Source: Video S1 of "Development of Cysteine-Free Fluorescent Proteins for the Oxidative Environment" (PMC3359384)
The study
The authors make fluorescent proteins without cysteines, for use in the secretory pathway and outside the cell, and test their brightness, diffusion and behaviour as tags in COS7 cells.

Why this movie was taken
It follows one tagged protein in living cells after a stress. COS7 cells transiently express mouse prion protein, a GPI-anchored protein, fused to the green tag cfSGFP2 with a signal sequence. The grey signal is this fusion protein; there is no separate marker for membrane, nucleus or cell death. Before imaging, cells were exposed for 3 min at room temperature to 0.5 mM CuSO4 in phosphate-buffered saline at pH 5.0. Single panel, confocal, at 32°C with the focal height held constant. The field is 81.9 µm wide and high according to the caption. The caption gives 1 frame per min; the printed clock runs from 00:04 to 14:51, probably hours:minutes, and the file seems to hold only about every third time point.

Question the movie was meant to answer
After brief copper exposure at acidic pH, what happens over time to the distribution of the tagged prion protein and to the cells expressing it?

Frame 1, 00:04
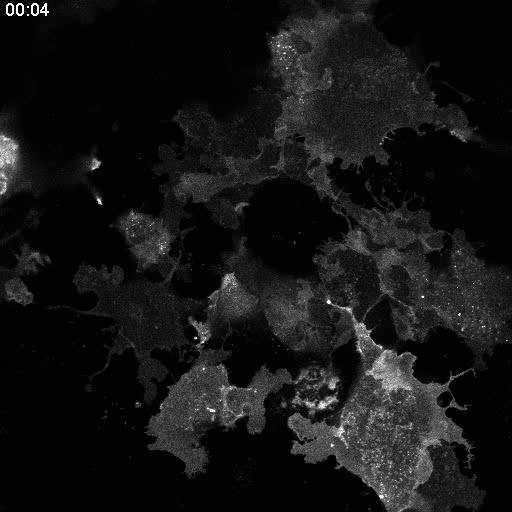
COS7 cells are making prion protein fused to cfSGFP2, which they carry through the ER and Golgi and display on the outer leaflet of the plasma membrane, held there by a GPI lipid anchor. In other cells, surface prion protein diffuses laterally and cycles through endosomes; its N-terminal repeats bind copper, which can speed its internalisation, and acidic pH can favour misfolding. The brief copper and acid pulse tests whether the protein stays spread over the surface, is internalised or clusters, and whether the cells tolerate the treatment.

At this first time point most expressing cells are still spread and attached. The fusion coats their broad lamellae and thin branched processes, brightening where membranes probably fold or overlap, as expected for a largely surface-held protein. Several cells also carry puncta, dense in the large lower cell and clustered in the small cell shown in the close-up; these are probably endosomes or secretory vesicles, though surface clusters are possible. One rounded cell holds coarse, bright clumps and may already be damaged or dying. Expression varies widely, as in transient transfection, and dark gaps may hold non-expressing cells. Without a pre-copper frame, neither puncta nor rounding can be attributed to the treatment.

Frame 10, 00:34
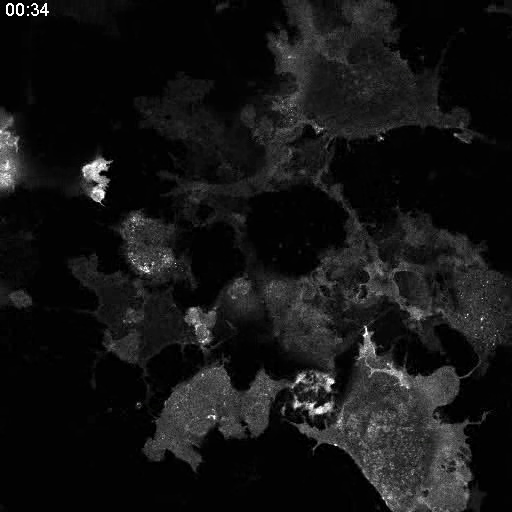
Half an hour on, most expressing cells are alive enough to remodel their edges, and the prion fusion still coats their surfaces rather than collapsing into puncta. The large lower cell pushes a rounded lamella out on its right flank while its left lamella shrinks to a pointed process. The bright extension above it narrows from a sheet to branched strands, and its tip holds until about 00:17 before pulling back. The large upper cell exchanges its spiky lower margin for a smoother, concave one. This is probably ordinary actin-driven protrusion and retraction, which the pulse has not stopped.

Protein handling varies from cell to cell. The small cell keeps dense puncta, brightens and gathers them toward its lower edge, while the upper cell loses most of its top cluster. The large lower cell dims by about a sixth and its dense puncta begin to thin. The large upper cell's coat stays as bright as before, so uniform bleaching is an unlikely cause; turnover, redistribution or a small shift out of focus could explain the dimming. Two small, bright structures on the left become thicker and lobed, perhaps blebbing or retracting cells. The clumped, rounded cell stays put without respreading, which strengthens the view that it is damaged or dead.

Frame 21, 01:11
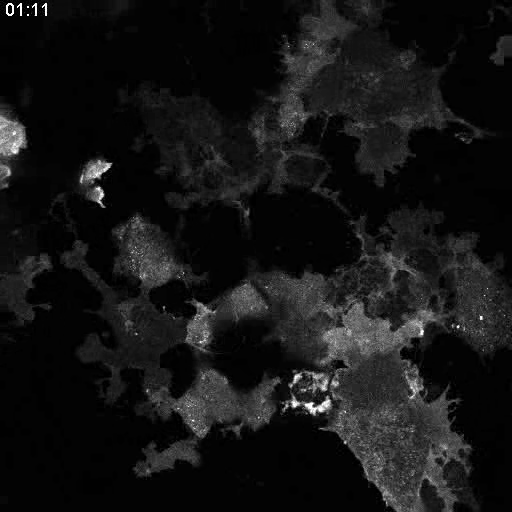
The treated cells are still motile, and the large lower cell now switches its direction of spreading. Its bright upper extension shrinks to a stub until about 00:51, then swells into a rounded knob by 00:57 and fans out into a broad lamella that meets or overlaps its neighbours by 01:11. Its right-hand lamella first widens, folds back around 00:51, and withdraws to a spiky, holed margin. Actin growth is probably stronger on one side while adhesions fail on the other. The prion fusion fills the new sheet, consistent with surface protein spreading laterally into it, though membrane delivery could contribute. Puncta over its cell body meanwhile keep thinning.

The upper cell similarly grows a lobe, which starts as a small knob on its lower margin at about 00:41. The small cell's dense puncta become finer and fainter, suggesting vesicle redistribution or turnover rather than progressive clustering. The lobed cell near the centre flattens and regains pointed attachments, which weakens the earlier blebbing interpretation for it. The clumped cell still does not respread. At lower left, a lamella pulls away to an apparently separate fragment, possibly still tethered by an undetected thin neck.

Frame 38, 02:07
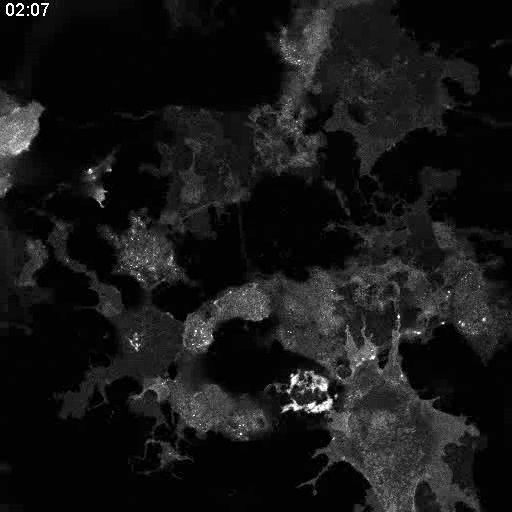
The prion fusion's puncta now change in opposite directions in neighbouring cells, while the surface coat persists. The large lower cell, densely spotted just after the pulse, keeps clearing its puncta: its body looks smoother and flatter by 01:31, and by 02:07 only about half of the starting punctate area remains. The small cell does the reverse. Its fine spots turn brighter and coarser from about 01:21 and are dense by 02:07, so its earlier fading was temporary. The lower-left cell gathers a compact cluster, and the upper cell's cluster starts to return. The gains probably reflect endosomal accumulation and the loss recycling, degradation or movement out of focus, although secretory vesicles or surface clusters remain possible. In copper-treated liver-derived cells, prion protein reaches endosomes within 15 minutes (PMC11807206). The late gains are therefore slow for direct copper-driven uptake, and without an untreated control the pulse cannot be blamed.

The large lower cell also withdraws its upper lamella quickly: holes open by 01:21, and by 01:31 mainly tapered spikes remain, probably retraction fibres held by surviving adhesions. Bright spots then collect at their base. Its left flank pushes out a lobe that pulls back and regrows before ending as branched strands, while its right margin refills. Strands now reach from the lower-left fragment toward its cell, supporting a tether. The clumped cell still does not respread.

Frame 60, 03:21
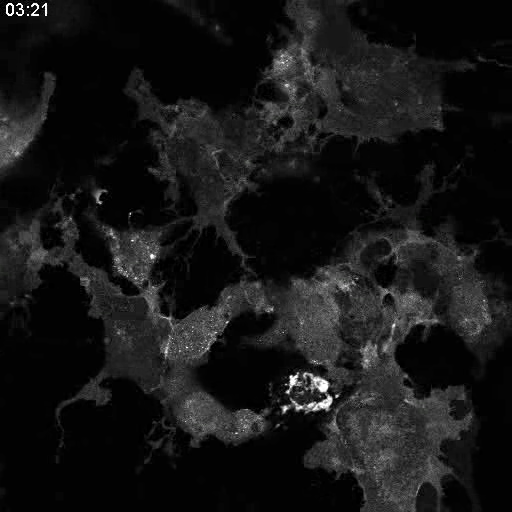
The prion fusion's puncta are clearly reversible in some cells, but the cells do not act together. The lower-left cell's compact cluster loosens and largely fades by 03:21, and the large lower cell goes on losing spots. The spots in the right-hand cell and in the cell beside the central gap become only a little dimmer, while the upper cell's bright material persists. Recycling, dispersal or degradation could explain the losses, as could vesicles leaving the focal plane. Acidification is another possibility, because GFP fluorescence is quenched in lysosomes (PMC11864615), so protein there could be hidden rather than gone. The small cell's many fine spots give way to fewer, coarser ones along its left edge, with one bright spot opposite by 03:07, probably through endosome clustering or fusion.

The cells also keep changing shape. The dim cell above narrows, sends branched processes downward from about 02:44 and later a lamella upward, as if polarising. The lower-left cell thins one lamella into a tail while widening its upper arm. The upper cell fills its concave margin, and the large lower cell replaces its left strands with a lobe. A bright cell at the upper-left edge draws back to a hazy, curved margin. The small, bright lobed structure beside it shrinks to a crescent, suggesting a retracting remnant or the tip of a process, while the clumped cell still does not respread.

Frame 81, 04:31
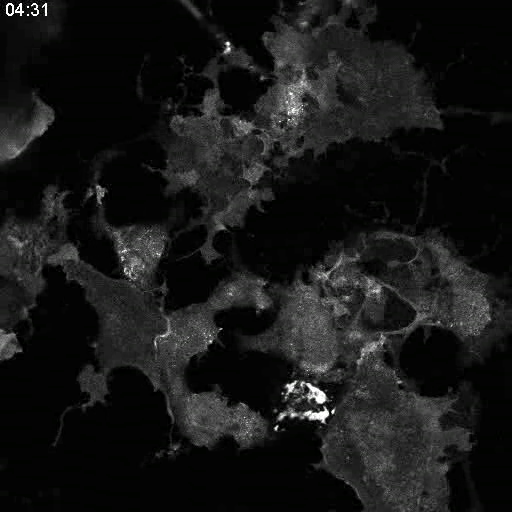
The cells still exchange old lamellae for new ones: the area they cover together barely changes and even reaches its highest level so far, although individual cells lose ground. There is no general shift of the prion fusion into puncta. The dim upper-middle cell loses its upward lamella, which frays into thin, branched strands by 04:17. Its downward processes also shorten, so the earlier suggestion of polarisation does not hold. A thick, bright, beaded process from outside the field meets those upward strands by about 04:17, so cells beyond the view may take part in the contacts. The large lower cell withdraws its left lobe by 03:57 and tapers at its top.

Between the central cells, a small opening widens steadily from 03:31 into a large, angular window rimmed by bright bands. These are probably taut or folded membrane where adherent edges part; dim signal inside suggests thin membrane or out-of-focus light.

Puncta remain cell-specific: the upper cell gathers a bright cluster, perhaps endosomal, while spots thin out in the cell beside the central gap and become sparse in the large lower cell. A hazy strand now joins the small, bright crescent to the small cell, so the crescent is probably the tip of that cell's process. The clumped cell's bright material settles into two bands without respreading, consistent with passive rearrangement of a dead cell.

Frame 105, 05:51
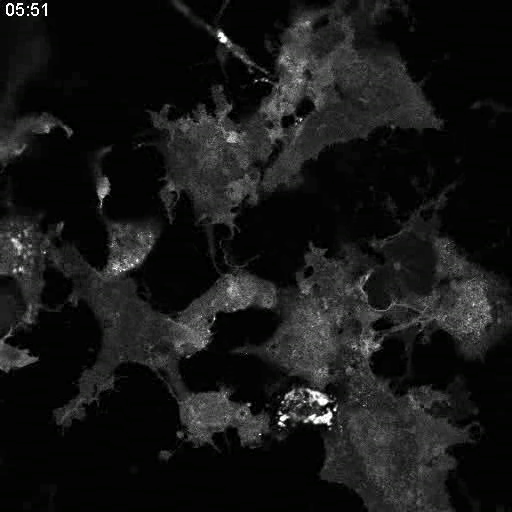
The cells still extend and withdraw processes nearly six hours after the pulse, and the prion fusion's puncta change independently from cell to cell. The dim upper-middle cell sends two broad processes down until they reach or overlap its neighbour by 04:57. Both then thin to strands by 05:24 while the body compacts, so contact does not become a lasting spread. The strands are probably membrane tethers held at their tips as actin support is lost. The lower-left cell does the reverse, rebuilding its thread-like tail into a broad arm.

The upper cell keeps its bright cluster until about 05:24, then loses most of it as holes open nearby; vesicle dispersal, turnover or movement out of focus could explain this. The left-edge cell meanwhile gains coarse puncta, probably endosomal. Between the central cells, the angular window proves temporary: its bands rearrange and membrane covers part of it. The clumped cell's material shifts into a ring without respreading, again suggesting passive rearrangement.

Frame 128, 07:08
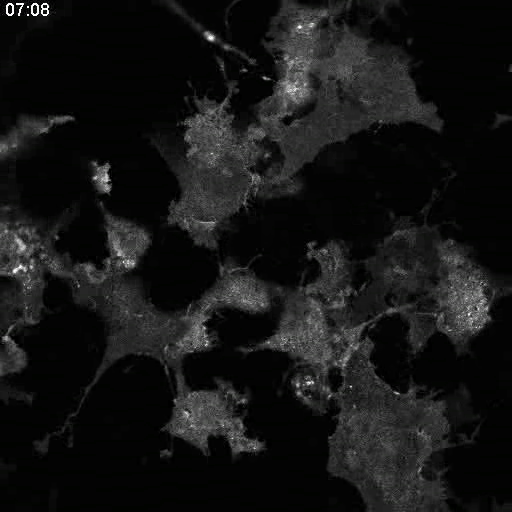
The clumped cell, long inert, now loses most of its bright material. Its clumps hold until 06:04, thin by 06:18, and by 06:31 leave a smaller rounded body that fades to a dim ring with a few internal spots by 07:08. Neighbours keep their prion signal, so bleaching alone is unlikely. A dead cell fragmenting, with debris detaching or leaving the focal plane, is the simplest explanation; engulfment by the abutting cell is possible but not shown.

The living cells keep remodelling. The lower-left cell's rebuilt arm collapses back to a thin, branched tail by 06:41, probably a retraction fibre held at its tip. The upper-middle cell loses its spiky left margin but spreads a smoother lamella, as its downward tethers fade. Dim membrane fills the former angular window while gaps open below it, suggesting shifting adhesion rather than lasting retraction.

Puncta still vary: the upper cell regains bright clusters, probably endosomal, and the small cell's spots gather toward its lower end.

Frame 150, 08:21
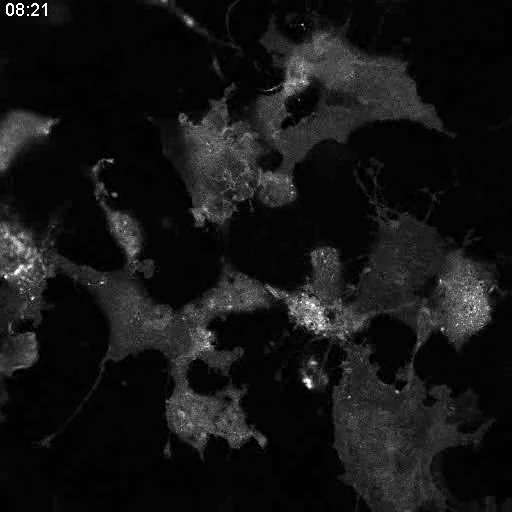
One cell beside the central gap contracts, and its prion fusion becomes concentrated as it does. The cell loses its broad left lamella from about 07:44, then by 08:08 is a compact, bright body crowded with puncta, tethered to its neighbour by a pointed process at 08:21. Less spread area and thicker, folded membrane probably raise the signal, with endosomes likely supplying the spots, so brightening need not mean new protein or aggregation.

The upper cell's cluster does the opposite. It peaks around 07:44 and has largely faded by 08:21 as dark holes open beside it, repeating its earlier gain and loss. The dim right-hand cell pushes lamellae upward, then withdraws, leaving branched strands, probably retraction fibres.

The small, lobed crescent at left draws out into a curl that appears continuous with the narrowing small cell, so it may be that cell's process rather than a separate remnant. The clumped remnant's spots brighten again before shrinking, so its earlier fading was probably partly focal.

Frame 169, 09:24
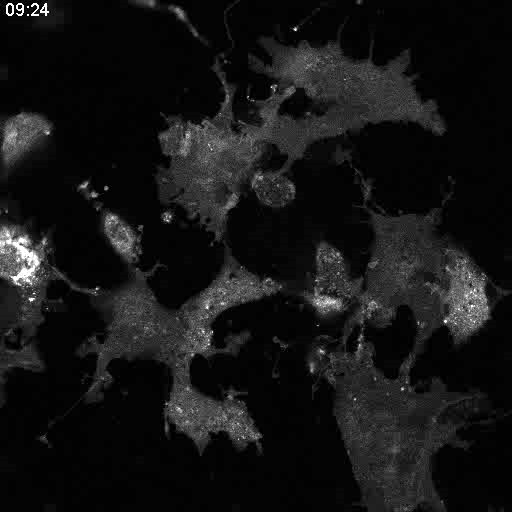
The contracted cell beside the central gap keeps shrinking instead of respreading. Its bright, punctate body shortens from 08:41 to a narrow band at the base of the adjoining lobe, and its link to the left neighbour fades. The prion fusion stays concentrated as the footprint falls, consistent with retracting, folded membrane; the cell could also be rounding up out of focus, and death is not established.

The left-edge cell's coarse puncta gather into an intense arc around a dim, probably nuclear, area. This fits juxtanuclear endosomes or Golgi, reached by inward transport along microtubules, but neither compartment is marked.

The small cell compacts to an oval while its curled process breaks into separate spots by 09:04, probably a retraction fibre left behind. Elsewhere protrusion continues: the upper-middle cell extends a point down to its neighbour, and the lower-left cell pushes membrane along its tail from about 08:51. The upper cell's cluster fades further as its upper margin becomes spiky, so neither puncta nor retraction is synchronised across cells.

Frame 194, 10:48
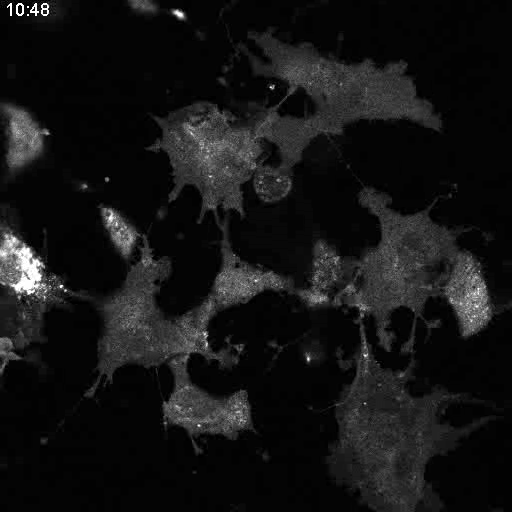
The left-edge cell keeps building up its prion-fusion store: the arc beside its probable nucleus thickens into a broad, intense mass. Puncta spread toward and into the process touching its neighbour, clearly from 10:04, before the process thins and they lie mostly at its base. This suggests vesicle traffic along the process as well as juxtanuclear accumulation, so inward transport alone is too simple; uptake and new synthesis cannot be separated, and transfer between cells is not shown.

The lower-left cell extends a lamella up to the tip of the small cell by about 09:50 and overlaps its side until about 10:40. By 10:48 the sheet has torn into thin strands that still reach the small cell's flank, so the contact lasts close to an hour and is not lost at once. The small cell stays spindle-shaped, holding a few coarse spots, probably endosomes. The upper-middle cell retracts its lower lamella into scallops between pointed attachments by 10:21, as expected when membrane under tension hangs between surviving adhesions.

The bright, spotted right-edge cell also starts to shrink, losing about a fifth of its footprint. A rounded, spotted body 6-7 µm across sits beside the upper cell's lower lobe, perhaps a cell fragment. The contracted cell's band dims, weakening sustained concentration there. The right-hand cell still protrudes upward, so motility persists nearly eleven hours on.

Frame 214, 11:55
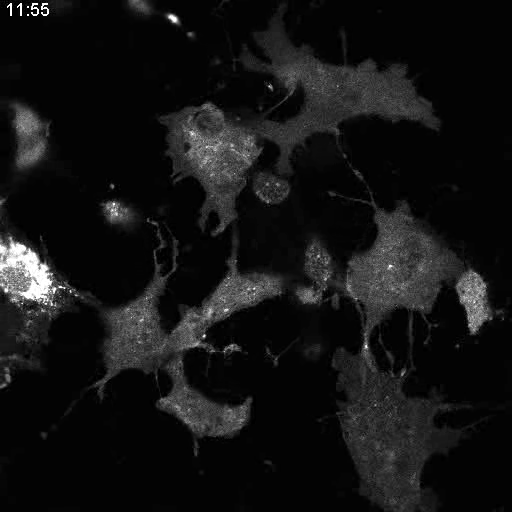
Several cells now lose spread area at once, some by fraying and one by smooth compaction. The right-edge cell, bright and spotted, contracts from a broad patch to a narrow body: its footprint falls by about two fifths between 10:48 and 11:55, while its mean brightness rises only slightly, so its total in-plane signal drops. It is probably rounding up as adhesions fail, with part of the cell rising out of the focal plane.

The lower-left cell's upper lamella opens into ragged lobes by 10:58, thins by 11:21, and leaves two long, branched strands. The right-hand cell similarly draws in its lower margin, leaving tethers to the large lower cell by 11:45, while its upper process narrows to a thread reaching toward the large upper cell. Contractile pull on membrane still anchored at its tips probably produces these retraction fibres, and the prion fusion still coats them.

The small cell keeps its elongated shape until about 11:21, then shrinks to a blurred, spotted patch. It is probably rounding up or detaching out of focus; its puncta remain, and death is not established.

In the left-edge cell, the bright store now almost encircles the dim, probable nucleus, favouring perinuclear endosomes, Golgi or ER over surface clusters. The upper-middle cell develops a sharply outlined round area near its top by 11:31, perhaps a nucleus shifted toward the edge or a large vacuole.

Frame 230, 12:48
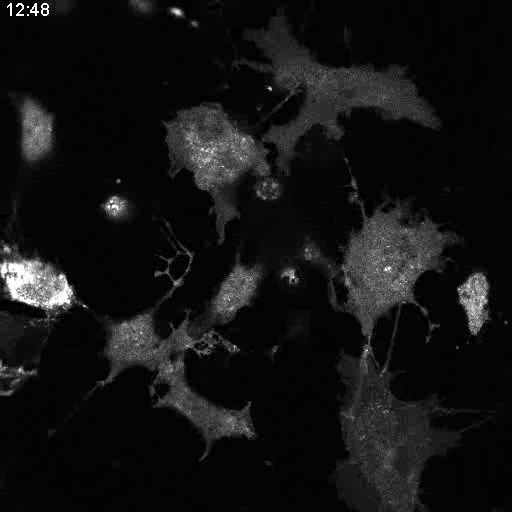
The left-edge cell, which has stored the most prion fusion, starts to contract after holding its shape until about 12:38. By 12:48 it has drawn its dim margin and scattered basal puncta inward, or lost them from the focal plane, and tapers to a smaller oval that still surrounds the dim, probable nucleus. Failing adhesions under actomyosin tension probably explain the sudden onset. Its store does not brighten as it shrinks, so there is no sign of a burst of uptake, and death is not established.

The lower-left cell's two strands cross-connect by 12:05 and narrow into a looped, branched thread, with a knob that comes and goes. The surface-coated retraction fibres are therefore still remodelling rather than inert. The neighbouring central lobe shortens into an oval from 12:21, leaving a mesh of similar strands behind.

The small cell is now a sharper, rounded ball of coarse spots, favouring rounding over complete detachment. The spotted lobe left beside the contracted central cell shrinks away by 12:31, leaving a compact bright cluster, perhaps debris. The right-edge cell, already compact, holds its narrow, bright shape without respreading. The right-hand cell swells upward, then turns spiky, so protrusion persists. The upper-middle cell's round outline blurs, leaving its identity open.

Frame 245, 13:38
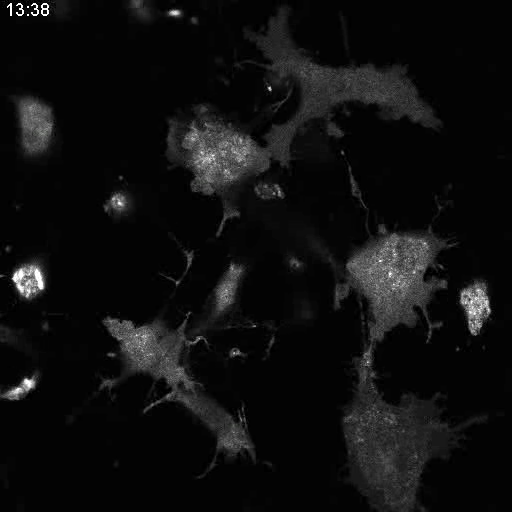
The left-edge cell now collapses: its footprint falls by more than half within about ten minutes, between 12:48 and 12:58, and it is a small, round ball from about 13:21 without respreading. It leaves bright specks behind. The collapse is fast and then stalls, as expected when the last adhesions give way under cortical tension. The ball stays intense but is no brighter per area than the spread cell was, and its total in-plane signal falls to about a third. Much of the rounded cell probably lies above the focal plane, so this is not evidence of further prion-fusion accumulation; death remains possible but unproven. The reticulated membrane below it condenses into a bright crescent after 13:21, probably another retracting edge.

The lower-left cell answers differently. Its looped thread opens by 13:11 and fades at its base, and its mesh thins to a few strands, yet it pushes a new lobe from 13:31 into the space toward the rounded cell. Lost contact might permit this protrusion, but that is a guess.

The upper-middle cell draws in to a brighter, lumpy body with blunt lobes, perhaps blebs. The right-hand cell also compacts, leaving fibres, while its paired tethers to the large lower cell give way to one spiky neck.

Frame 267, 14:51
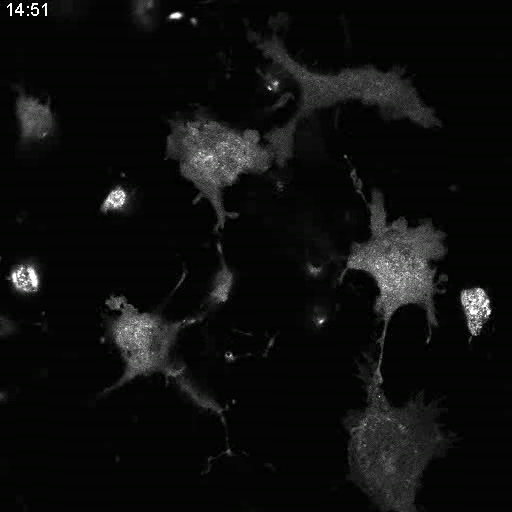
The surviving cells still trade protrusion for retraction nearly fifteen hours after the pulse, but few extensions last. The lower-left cell's new lobe reaches out by 13:51, splits into fingers, swings upward by 14:28 and shrinks to a ragged ruffle. Its advance toward the rounded cell was thus transient. The broad arm below it narrows to a dim tail ending in a branched thread by about 14:08, probably a retraction fibre. The central lobe condenses into a knot on a thin strand, probably a membrane tether, that seems to link the upper-middle and lower-left cells.

The right-hand cell draws its neck to the large lower cell into a taut thread by 14:38, then pushes blunt lobes upward, consistent with contraction at one side and actin growth at the other.

The rounded left-edge cell does not respread, and the crescent below it withdraws from view. The right-edge cell remains a compact, bright, granular body. The small cell brightens from 14:15 after fading from view, probably by compacting or entering focus. Overall, spread cells keep a prion-fusion surface coat while rounded ones hold bright, granular signal. Without untreated controls, copper's contribution remains unresolved.

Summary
COS7 cells make the prion fusion in the secretory pathway and display it on their surface through a GPI anchor. At 00:04 it coats broad, overlapping lamellae; the large lower cell is densely punctate (probably endosomes or secretory vesicles), and one clumped cell already looks damaged. Cells then repeatedly extend and withdraw lamellae, probably through changing actin growth, adhesion and contraction. Covered area rises from about 35% of the field to 40% near 04:44, then falls to 16% by 14:51. Puncta change independently: the large lower cell clears about half by 02:07 and most by 05:51, the small cell gains them by 02:07, and the upper cell's cluster peaks near 07:40 and is gone by about 09:24. The clumped cell loses most of its material between 06:04 and 06:44. The left-edge cell builds a bright store from about 05:51 to 12:30, perinuclear by 09:24, then collapses between 12:38 and 12:58. The right-edge cell shrinks from about 09:24 to 12:20 into a bright, compact body. At the end fewer, compact, separated cells are joined by thin threads, while the large lower and large upper cells remain spread with diffuse, surface-like signal.

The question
The movie answers the question partly. The fusion does not move wholesale from surface to puncta: spread cells keep diffuse signal at 03:21, 07:08 and 14:51, while puncta fall in one cell as they rise in another. One cell accumulates strong perinuclear signal (11:55) and then rounds up (12:38-13:21). Expressing cells as a group hold their area for about five hours and then lose more than half of it, and several round up, but others still protrude at the end. Whether rounded cells died is not shown. The right-edge cell brightens as it compacts; the left-edge cell does not. GFP is quenched in lysosomes (PMC11864615), so fusion in acidic stores may go unseen. Without a pre-treatment frame, untreated or acid-only cells, and compartment or death markers, the changes cannot be assigned to copper, acid, expression or light exposure.

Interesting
1. The left-edge cell accumulates perinuclear fusion for more than six hours before it collapses. Overloaded endosomes, lysosomes, ER or Golgi could precede failing adhesion, or both could reflect general stress. The sequence is clear, but causation is weak: it rests on one cell, and the right-edge cell rounds up without such a store. Test with Rab7, LAMP1, ER and Golgi markers, an annexin V or membrane-integrity dye, and many cells with and without copper.

2. Retracting cells leave fusion-coated threads that branch, bead and sometimes appear to bridge cells (11:55, 14:51). They are probably retraction fibres; in other cells the tips and branch points of such fibres form migrasomes, which can be engulfed by other cells (PMC10120322). The threads are clear, but neither migrasomes nor transfer are shown. Test with actin and tetraspanin-4 markers and co-cultured, differently labelled acceptor cells.

3. Neighbours given the same pulse diverge: some become compact and bright while the large lower cell stays spread. In copper-exporter-deficient liver cells, extra prion protein lowers copper tolerance only if its copper-binding sites are intact (PMC11807206), so expression might set tolerance. Here, however, the large lower cell starts as one of the brightest spread cells and survives, so starting brightness alone does not predict the outcome; clearing its early puncta might help, but that is a guess. Test by relating starting fluorescence and puncta to survival, using a GPI-anchored cfSGFP2 control without prion protein and a mutant lacking the copper-binding repeats.

